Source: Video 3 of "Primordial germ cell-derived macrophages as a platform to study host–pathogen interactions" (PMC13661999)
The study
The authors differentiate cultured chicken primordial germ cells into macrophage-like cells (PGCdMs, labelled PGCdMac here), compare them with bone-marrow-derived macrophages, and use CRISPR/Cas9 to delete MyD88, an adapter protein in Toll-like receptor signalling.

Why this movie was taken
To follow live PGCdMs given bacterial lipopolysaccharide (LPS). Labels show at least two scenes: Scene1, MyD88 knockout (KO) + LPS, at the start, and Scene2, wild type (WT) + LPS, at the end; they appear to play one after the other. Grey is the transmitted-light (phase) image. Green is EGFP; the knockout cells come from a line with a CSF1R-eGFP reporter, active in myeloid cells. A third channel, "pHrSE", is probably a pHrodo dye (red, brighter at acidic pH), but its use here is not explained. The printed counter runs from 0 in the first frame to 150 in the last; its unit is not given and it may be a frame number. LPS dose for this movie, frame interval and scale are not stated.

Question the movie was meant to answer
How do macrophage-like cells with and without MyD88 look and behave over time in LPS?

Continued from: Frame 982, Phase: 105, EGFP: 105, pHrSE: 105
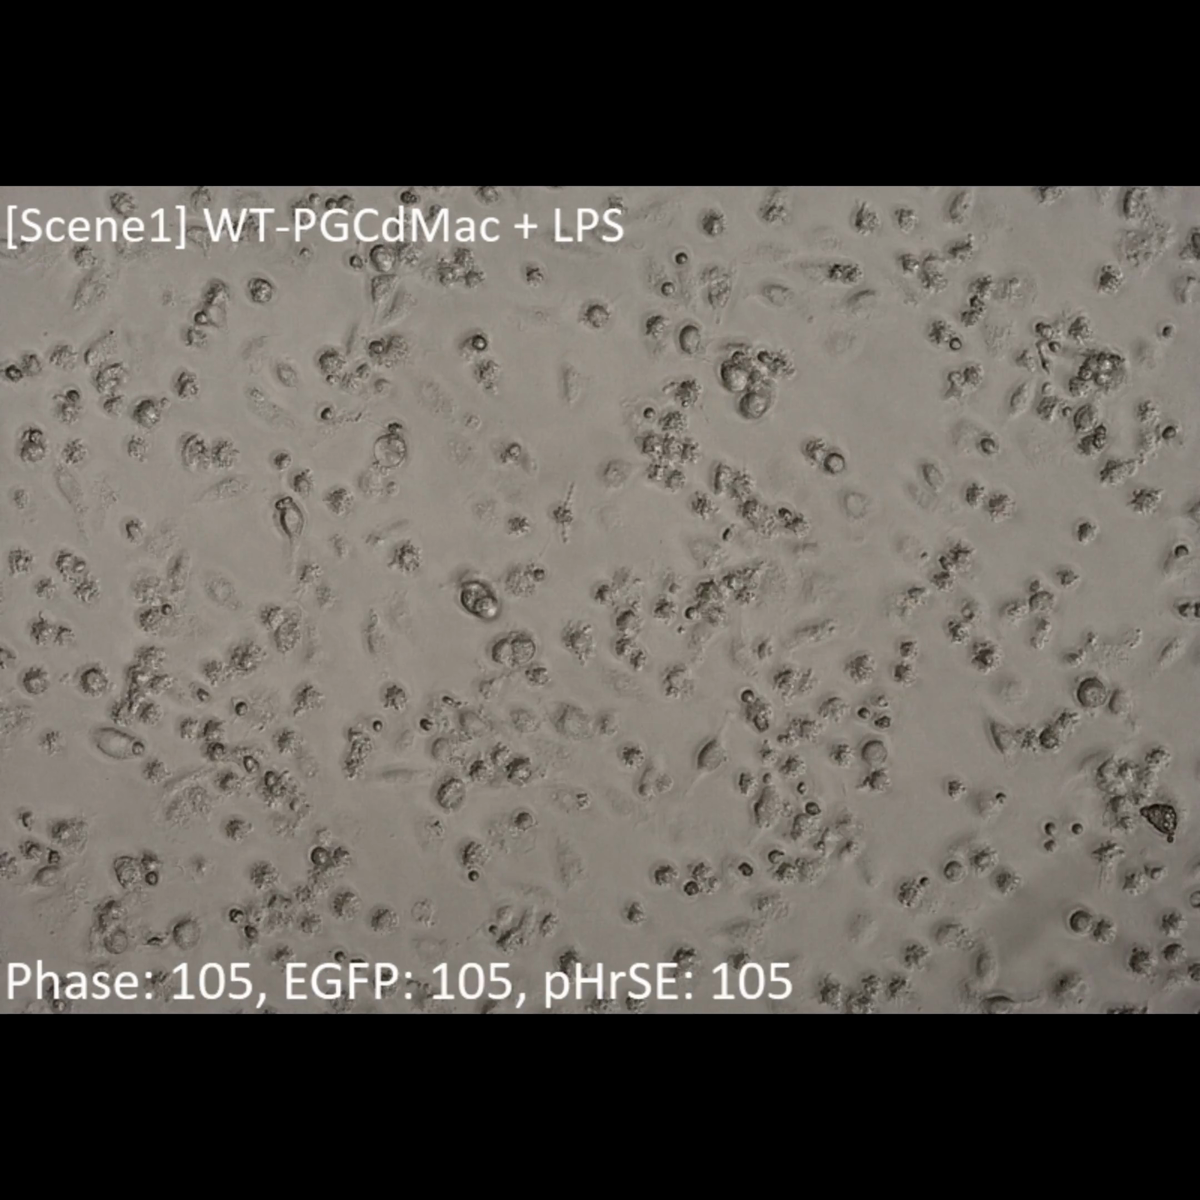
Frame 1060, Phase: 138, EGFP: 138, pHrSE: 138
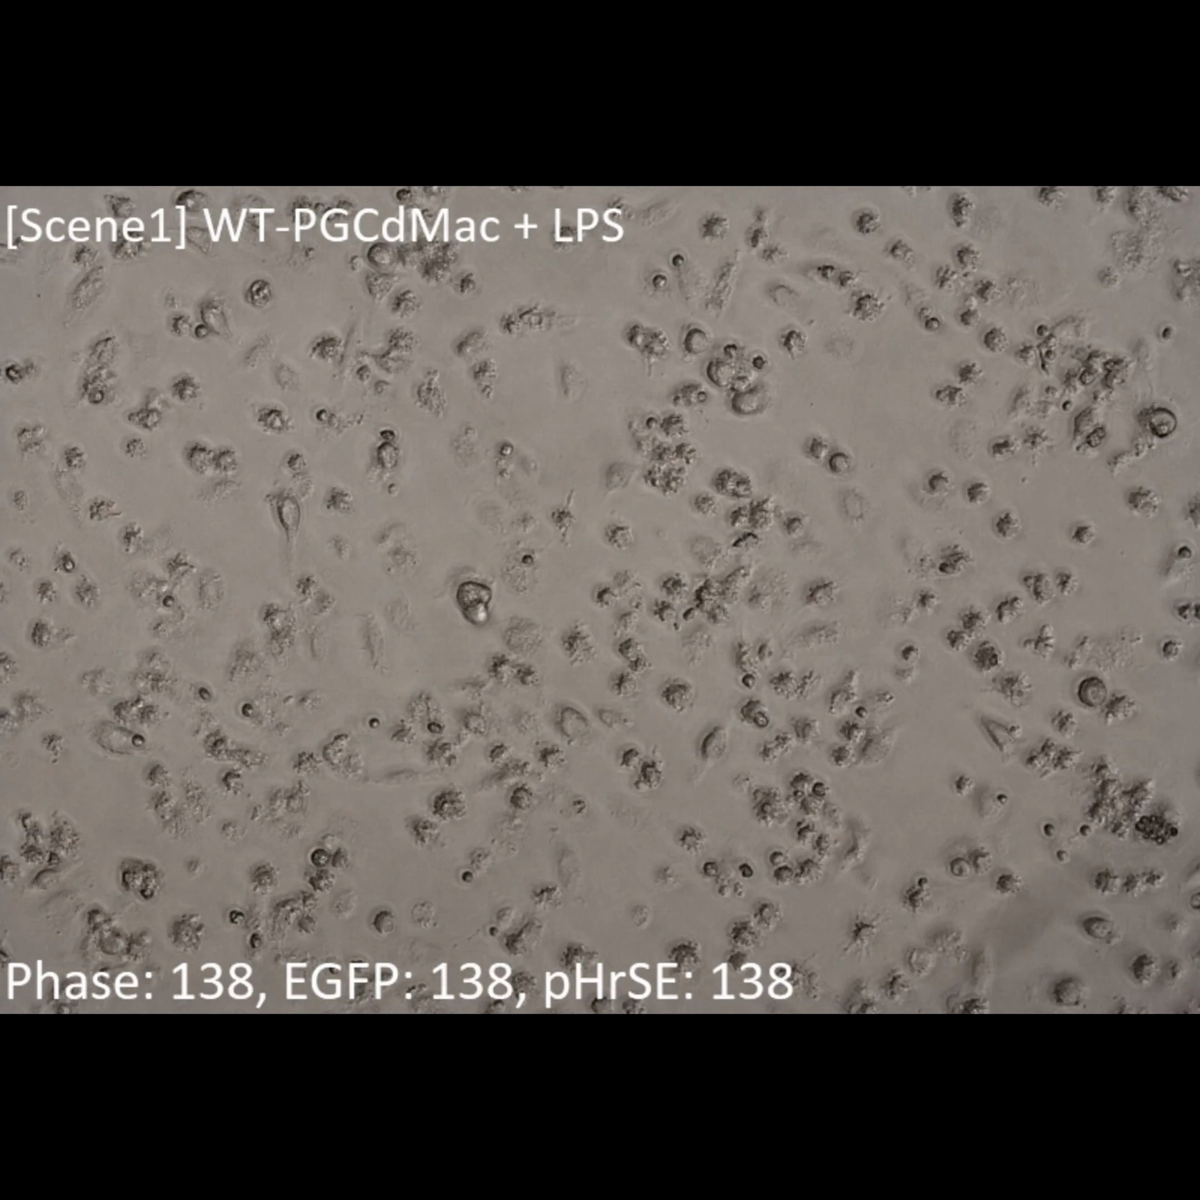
The wild-type macrophages still exchange contacts at 138, so motility, though slower, outlasts the stage when the knockout fields were nearly inert. Near a wedge-shaped cell that stays anchored, small granular cells pull out of a row and regroup beside it, while the looser group above them breaks into separate, rough-edged cells. This continues to fit MyD88-supported survival, though not proof of it.

A second cell balloons near the right edge. From about 125 a pale, thin-walled bubble grows around a small dense body, and by 138 it is a crisp round shell with the body inside. A blister swelling around a condensed cell body, or a macrophage wrapping a corpse into a large vacuole, would both look like this. The first ballooned cell, a pale patch until now, has a smooth oval outline again but stays low. Stress shows elsewhere too: the large smooth trio, already drawn closer together, becomes partly granular, and a large granular cell near a crisp, thick-walled body toward the left turns low and pale, by flattening or lysis.

At about 123 a dense, angular body bordering a cell cluster abruptly becomes a lumpy bunch of round beads. Adjoining macrophages may be handling a dead aggregate, but it could be breaking up or turning by itself. No pHrSE signal is evident, so acidified uptake is not shown.

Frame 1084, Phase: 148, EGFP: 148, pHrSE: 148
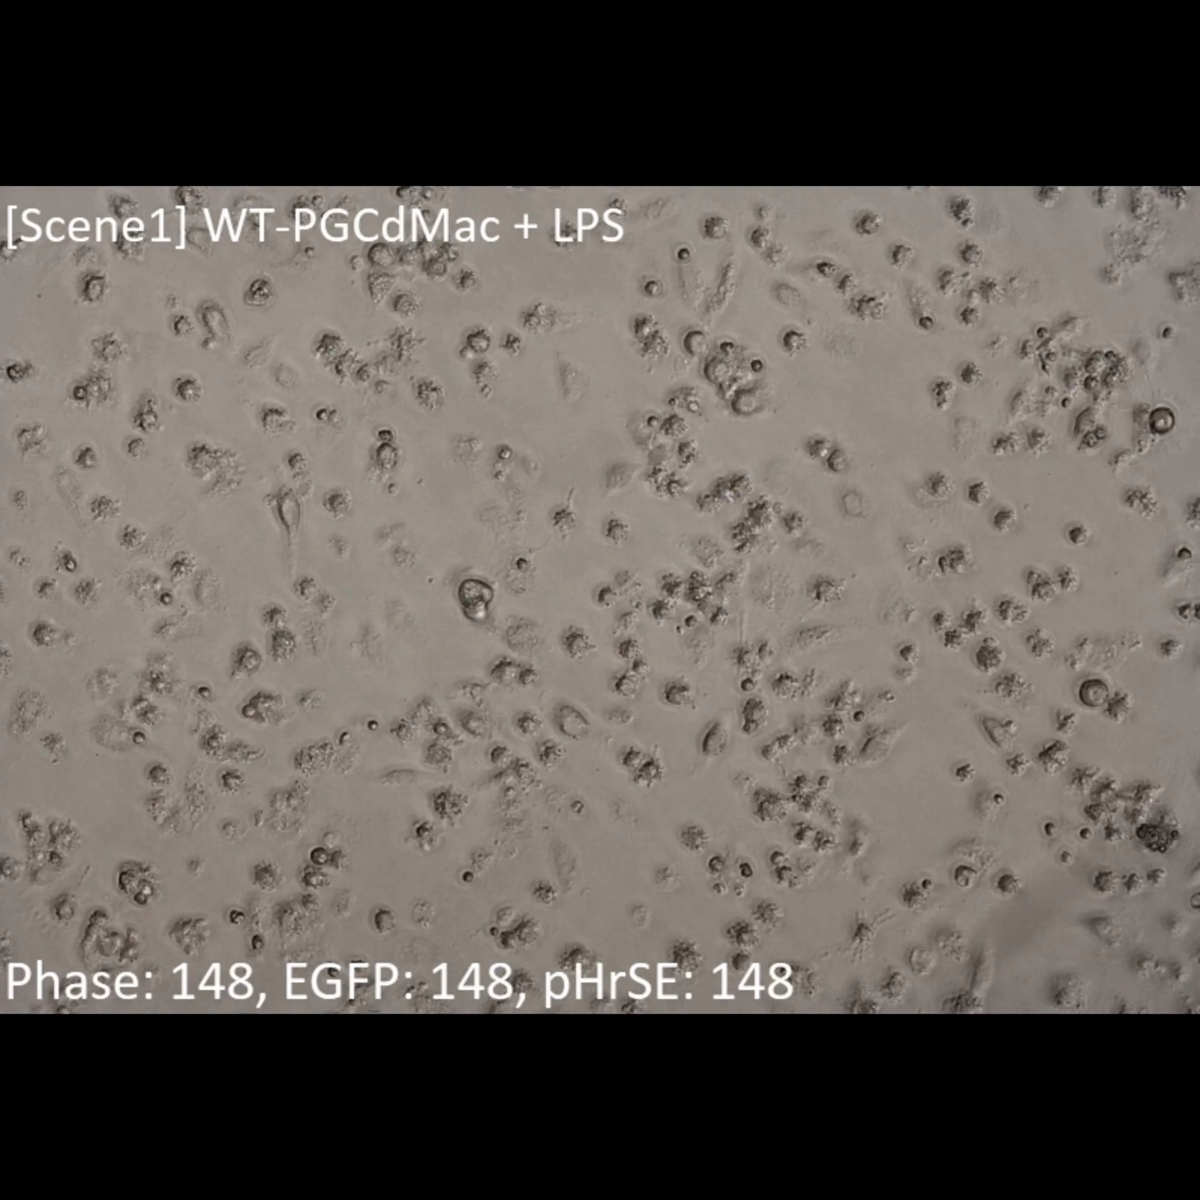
The wild-type macrophages are still moving at 148, almost at the end of the run, so they have outlasted the knockout cultures without a matching collapse. Below the large-cell trio, two neighbouring groups join into a branched chain by about 143 and stay in contact, while other granular cells shift position by about a cell width. Most cells, however, now move little from picture to picture. The cell with the long process remains anchored, and the first ballooned cell persists only as a low, smooth oval.

The newer balloon at the right edge draws in to a small, very crisp sphere by about 143 to 148, leaving a pale granular remnant beside it. Shrinkage of a swollen blister or vacuole fits better than rupture. Other shape changes remain local and mixed. A granular pair toward the left becomes one broad, low patch, through spreading or lysis, while a few pale, flat cells become compact. The dense body that turned into a bunch of beads is somewhat tighter but still beaded.

The contrast supports MyD88-dependent survival or motility, but different starting states and no untreated controls prevent attribution to LPS signalling. No pHrSE signal is evident, so acidified uptake is not demonstrated.

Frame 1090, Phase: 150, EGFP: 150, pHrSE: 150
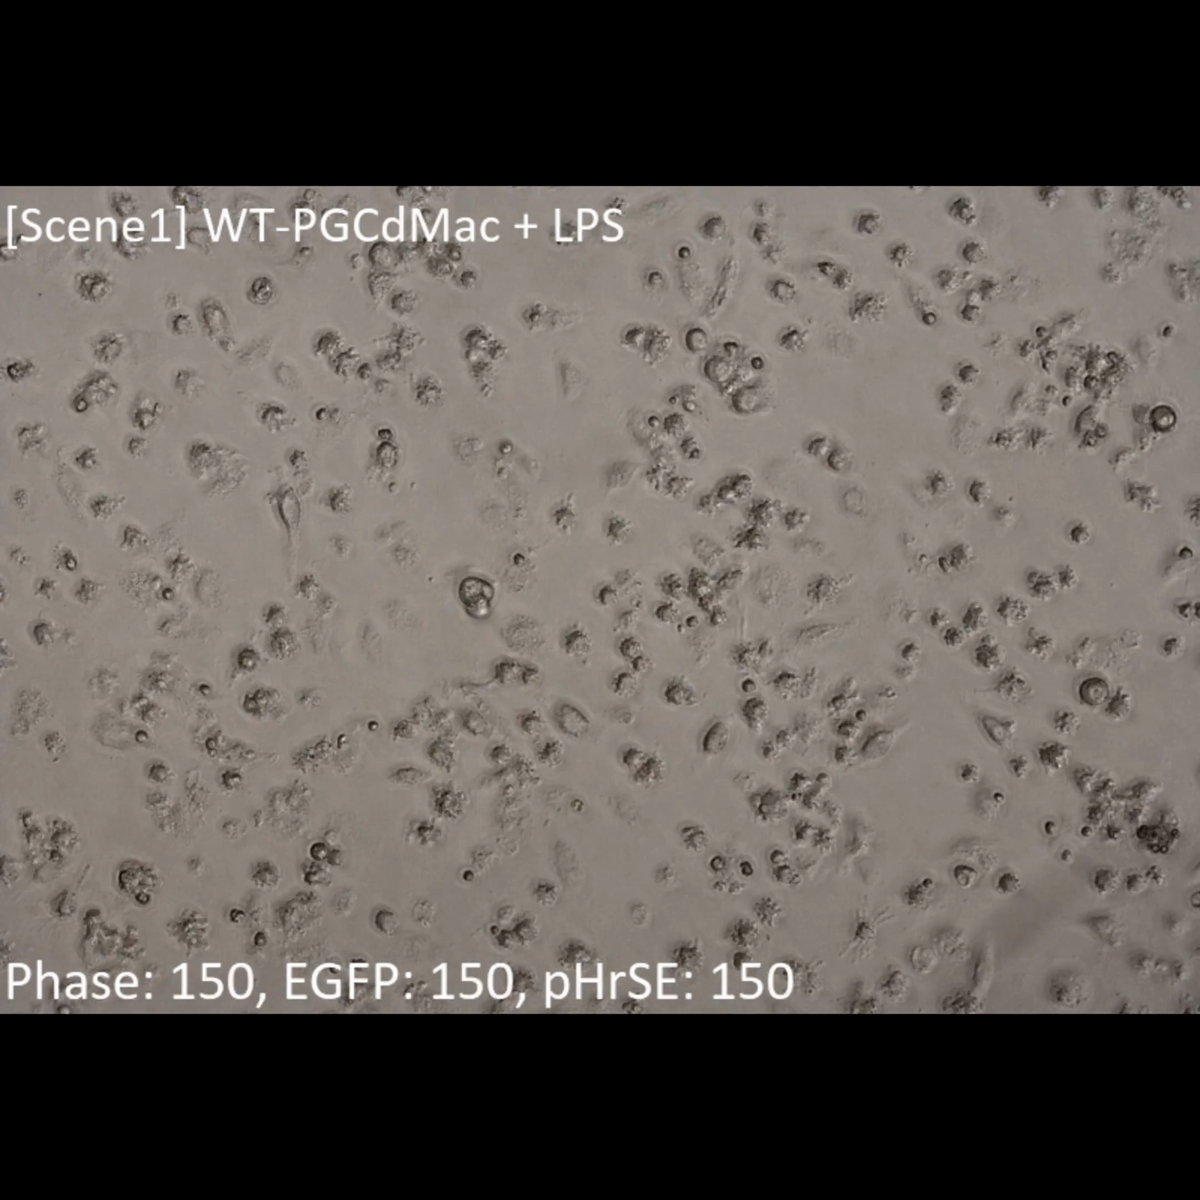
The wild-type macrophages are still remodelling when the run ends, so there is no terminal standstill like that of the knockout fields, although they move much less than at the start. Over this last short step, a stacked pair beside the large-cell trio swings round to lie side by side, and the branched chain below the trio stays linked while its members loosen slightly. A granular cell below and to the right of the crisp, thick-walled body toward the left has a thin sideways process, and a low granular patch to its left draws into a narrow, elongated shape. Such directed changes probably need working actin and adhesions.

Losses remain scattered: two compact round cells become paler and less distinct, by flattening or lysis. The newer balloon is a crisp sphere, the first one a pale oval, and the cell with the long process persists.

Overall, this single wild-type field fits MyD88 supporting survival and motility in LPS, but differing starting states and possible line differences remain alternatives, and without untreated controls the role of LPS is unresolved. Still no pHrSE signal shows acidified uptake.

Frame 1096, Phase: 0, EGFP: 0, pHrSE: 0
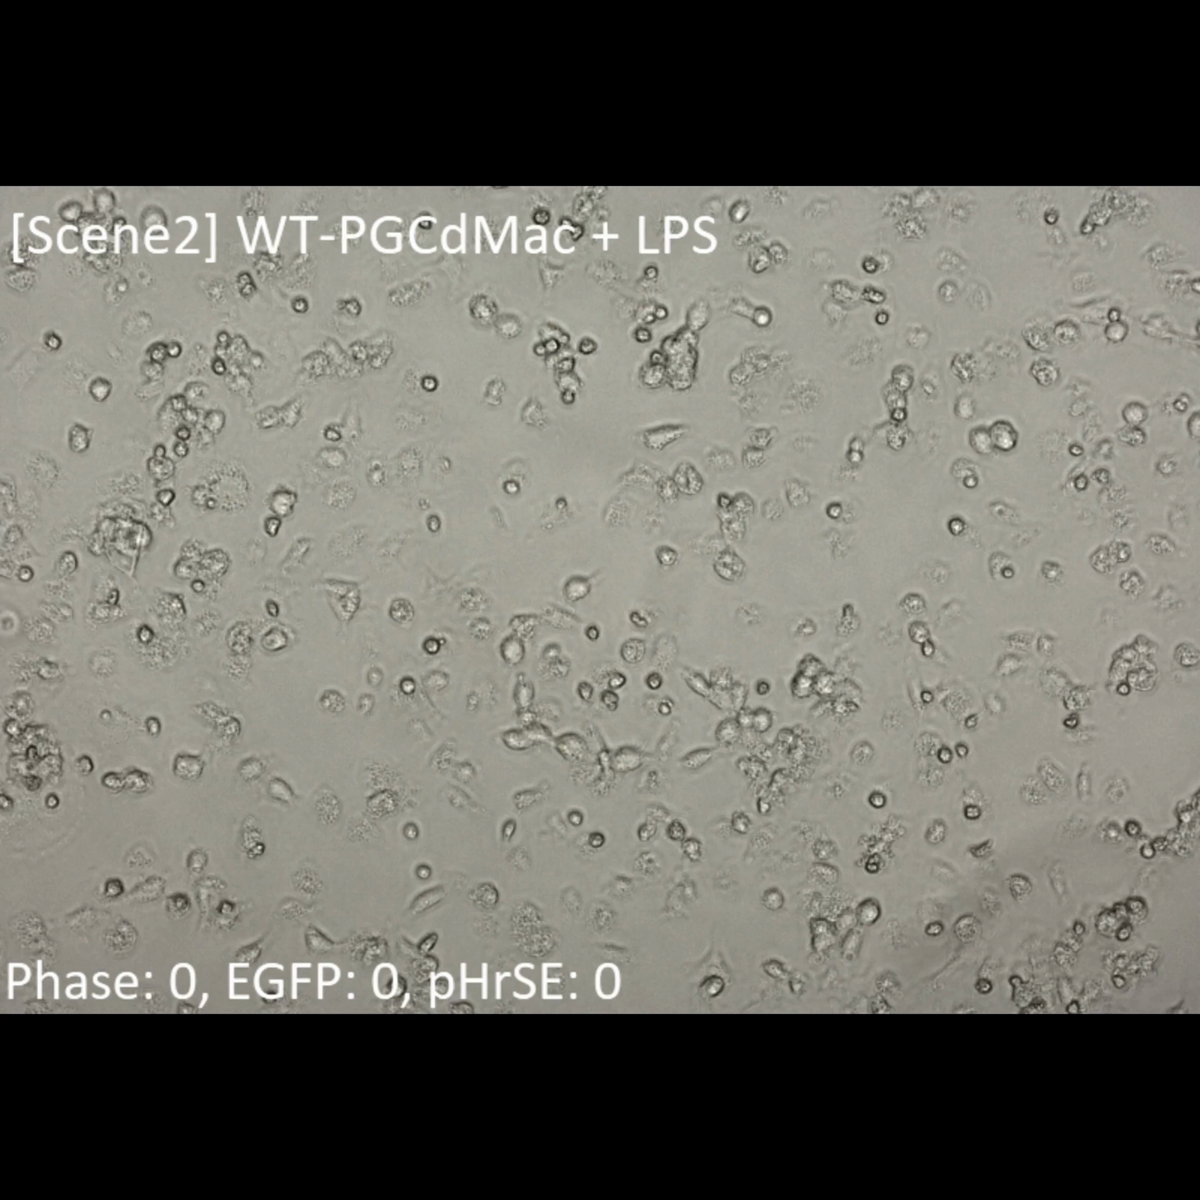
The macrophages now in view are a second wild-type field at its own starting point, so their smoother, rounder look is not a recovery of the first field's rough-edged cells. They begin much as that field did: many are round or granular, some are gathered in clumps, pale flat cells lie between them, and small dense bodies are scattered throughout. Only a minority are spindle-shaped or tapered. This shared starting state suggests that low spreading belongs to the wild-type culture or its preparation rather than to one patch, which keeps the comparison with the well-spread knockout cells uneven.

Below the centre, rounded and pear-shaped cells form a linked chain, probably held by cell–cell adhesion or thin processes. No EGFP or pHrSE signal is evident.

If these cells also keep exchanging contacts and avoid collapse past 30 to 85, the difference will be repeatable, although both fields may share one well.

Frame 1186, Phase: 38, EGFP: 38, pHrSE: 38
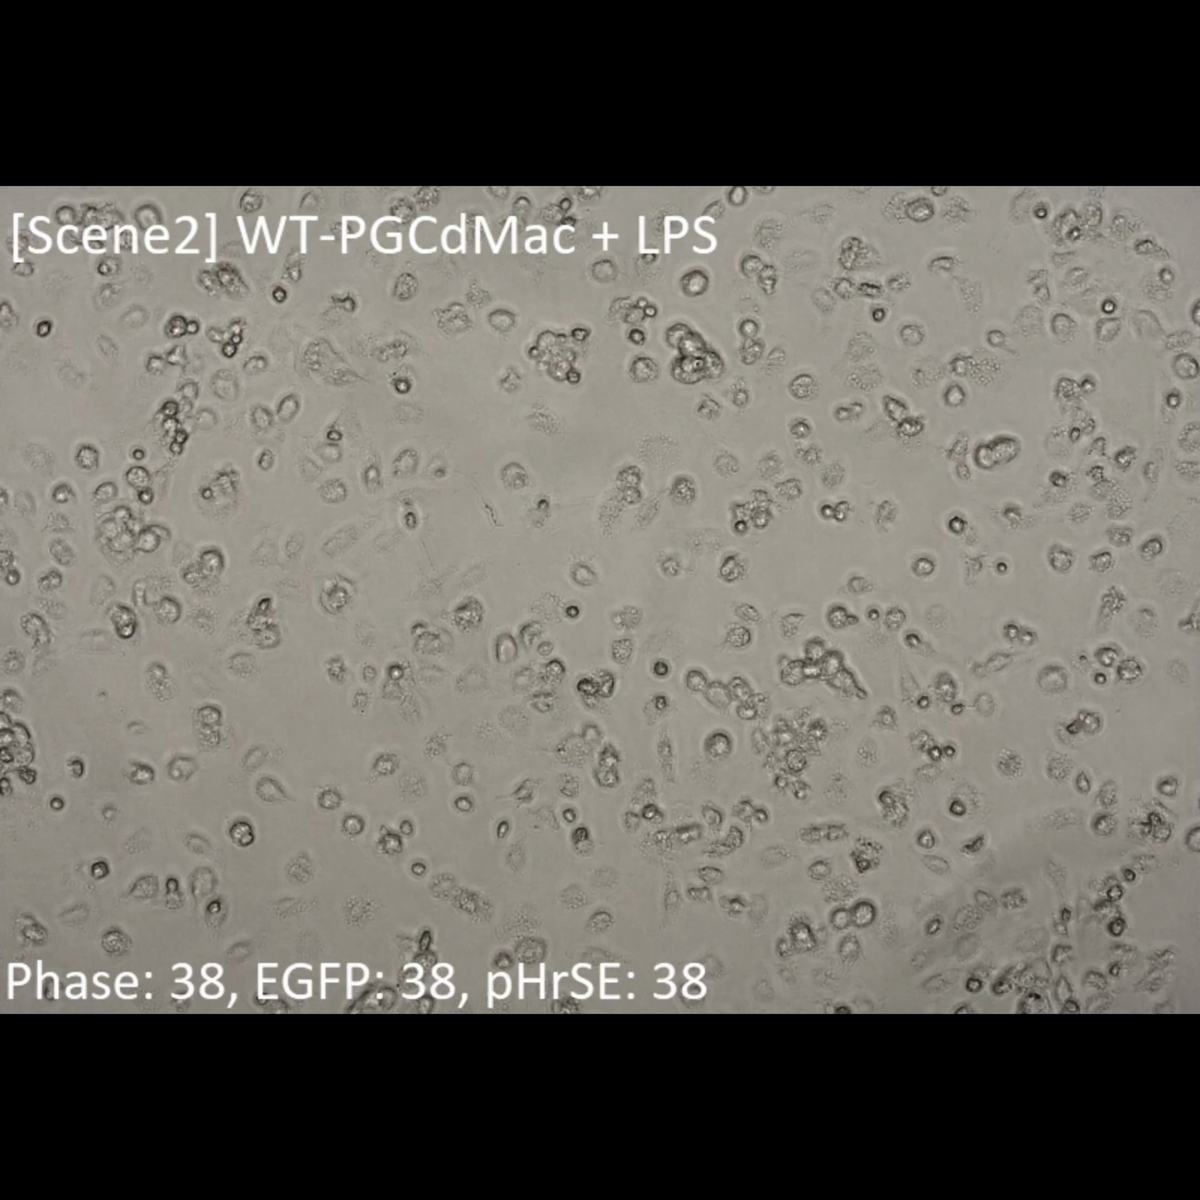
The second wild-type culture also keeps making and breaking contacts past 30, without the near-simultaneous rounding seen in the knockout fields, so the first field's activity was not a local oddity. The linked chain below the centre disperses, while the compact clump to its right draws out into an oblique, tapering group by about 18 to 25 and holds that shape to 38. That change probably needs working actin and cell–cell adhesion. Near the top, another clump loses its link to an outlying round cell and becomes compact. As before, few cells were spread at the start, so limited rounding could be missed.

Dense bodies fare differently. One pair right of the tapering group hardly moves, whereas another body to its right lies against or over a granular cell from about 13 onward. The macrophage could be probing or engulfing a corpse, but overlap looks similar and no pHrSE signal shows acidification. Nearby, a large round cell turns paler by 30, by flattening or early lysis.

